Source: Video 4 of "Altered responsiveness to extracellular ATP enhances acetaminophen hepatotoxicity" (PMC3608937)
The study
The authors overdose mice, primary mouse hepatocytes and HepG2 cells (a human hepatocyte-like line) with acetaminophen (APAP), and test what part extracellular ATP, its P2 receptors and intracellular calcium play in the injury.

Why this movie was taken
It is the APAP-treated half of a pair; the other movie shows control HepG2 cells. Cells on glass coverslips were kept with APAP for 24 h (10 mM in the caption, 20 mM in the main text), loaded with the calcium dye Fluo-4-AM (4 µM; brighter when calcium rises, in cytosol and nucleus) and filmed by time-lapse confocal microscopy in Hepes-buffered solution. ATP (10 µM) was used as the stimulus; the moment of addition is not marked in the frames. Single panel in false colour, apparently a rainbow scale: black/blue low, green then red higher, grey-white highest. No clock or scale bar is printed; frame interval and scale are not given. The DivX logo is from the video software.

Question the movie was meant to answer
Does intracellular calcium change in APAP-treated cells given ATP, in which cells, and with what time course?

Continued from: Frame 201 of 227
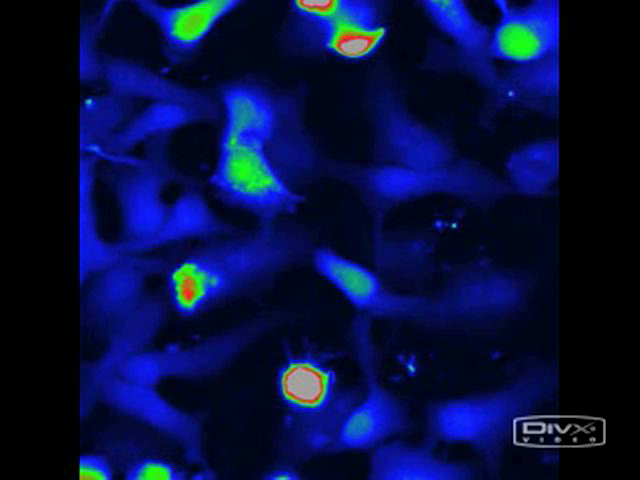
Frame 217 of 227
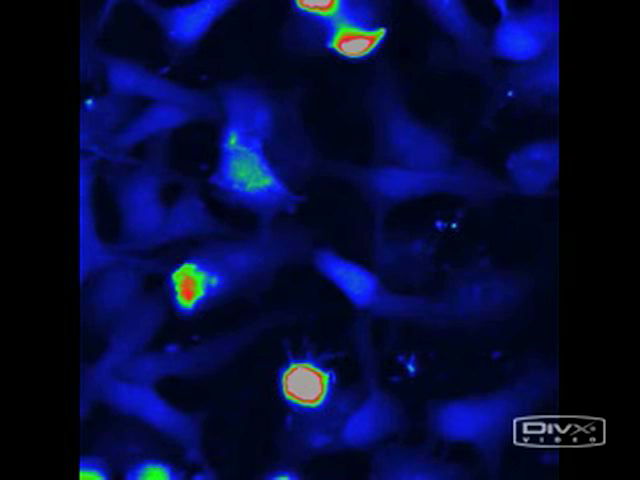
Pumps now bring nearly every remaining responder toward its low pre-response level, and no cell starts a strong new rise. The top-edge cell left of centre and the upper-right corner cell lose their central signal together, fastest from about frame 206, while the elongated middle cell and the cell below it fade more gradually; the elongated cell is now below the level it had in the first frame. In the adjacent pair both partners decline, where earlier they diverged. This longer, more widely shared quiet strengthens the case for fading ATP, receptor desensitisation or less-filled stores, though a late round of cycling is still possible. The bright specks between cells barely fade over these frames, which argues against bleaching as the main cause.

The lower adjacent cell keeps a speckled residue as its smooth signal falls, probably dye held in organelles. The thin left-edge process dims again, so its rise was brief.

The rounded cell and the upper-edge pair stay near the top, and the ragged body is brighter than at the start. All may be injured and calcium-overloaded, since their signals have grown while everything else clears.

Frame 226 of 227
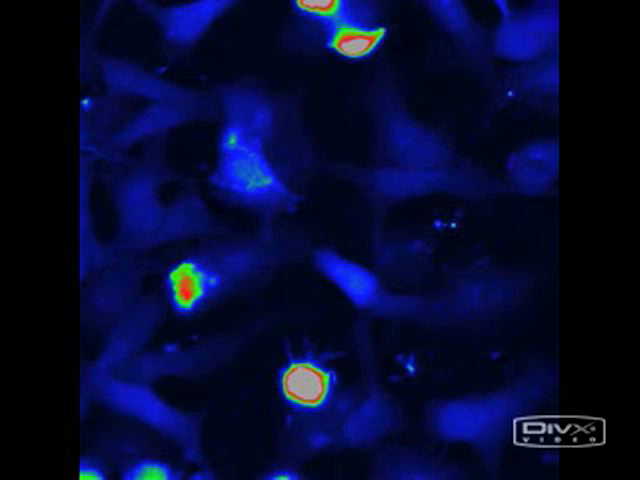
Pumps are finishing calcium clearance in the last responders, and no cell starts another cycle. The lower of the adjacent pair keeps losing its smooth signal, while a granular residue and a small spot at its upper end persist, again suggesting dye or calcium held in organelles. The flat cell beside the rounded one fades toward its surroundings, and the upper-right corner cell dims slightly. The elongated middle cell barely changes and sits below its starting level, so its early climb has fully reversed.

Most spread cells also end slightly dimmer than they began, which probably reflects dye loss or bleaching on top of recovery. The continued quiet adds support for a fading stimulus, receptor desensitisation or poorly filled stores, but the movie cannot separate these or exclude later cycling. Of two cells at the lower-left edge that remain mid-scale, the outer one is back at its own starting level and the other is still above it. The rounded cell, upper-edge pair and ragged body end brighter than they began. Most drug-exposed cells therefore raised and cleared calcium, probably in response to ATP; whether acetaminophen altered that response needs the control movie.

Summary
HepG2 cells keep cytosolic calcium low by pumping it into the ER and out of the cell. ATP can raise it through P2Y receptors, via IP3 and store release, or through P2X channels. After 24 h with acetaminophen, the spread cells were quiet until about frame 57, although the compact bright cells, most clearly the elongated middle one, climbed gradually before that. From frames 57–61, separated cells rose abruptly, and most others joined by frame 84. Calcium signal was strongest in probable nuclei.

Recovery was slower and uneven. From about frame 90 to 185, most responders rose again, out of step even with touching neighbours. Clearance then dominated, and strong new cycles had stopped by about frame 201.

The elongated middle cell finished below its starting level, so it recovered. The rounded cell's saturated area grew almost fourfold, steadily and with no step at the burst, and the upper-edge pair and ragged body also brightened, suggesting progressive overload or dye accumulation unrelated to ATP timing.

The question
Yes, intracellular calcium changes in most of these acetaminophen-treated cells. Spread cells with low starting signal respond, first near the left edge, below the middle cell and at upper right (frames 59–64), then across the field (to frame 84); one right-edge cell waits until about frame 135. Rises take a few frames and declines take tens; repeated rises precede a near-complete return (frames 201–226). The rounded cell, upper-edge pair and ragged body do not recover.

In the control movie the burst begins at nearly the same frames (58–61), which supports ATP added then in both. Control onsets are tighter: most sites reach half their rise by frames 61–67, against 61–74 here. Control cells mostly rise once and decay: 8 of 72 responding sites showed a repeat, against 31 of 39 here. Acetaminophen may therefore favour delayed, repetitive signalling, but this compares one field each, and the control cells are much denser. The frame interval is unknown and nearly every fifth frame repeats the one before, so real timing remains open.

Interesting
Cells repeat calcium rises with a typical spacing of about 40 frames, but each keeps its own: roughly 34 at the lower edge, 37 below the middle cell and 45–50 at lower right. This could reflect cell-specific IP3 release and store refilling. In HepG2 cells, ATP-evoked calcium rises have been linked to P2Y11, and in the related Huh-7 line P2X agonists had no effect while ATP still worked, more weakly, without external calcium (PMC5514908). I am confident of the asynchrony, less of the mechanism. Calcium-free buffer, IP3-receptor block and P2 antagonists would test it.

At rest, several cells hold speckled signal beside the area that later lights up as the probable nucleus, clearest at upper and lower right (frames 1, 64, 107). It is probably dye in organelles. Much has faded by frame 226, perhaps through organelle calcium loss, though specks of debris also lose over half their contrast, so bleaching contributes. Confidence is moderate; ER-targeted calcium sensors and a nuclear stain would help.

The elongated middle cell climbs before the shared burst, peaks near frame 80 and shows a second slow rise near frame 172. It might be injured, or more sensitive to ATP released by neighbours. A few control cells also show rises before the burst, so early activity alone does not prove drug injury. Confidence in the early rise is high, in its cause low. Apyrase, which degrades ATP, with a viability dye would separate these.

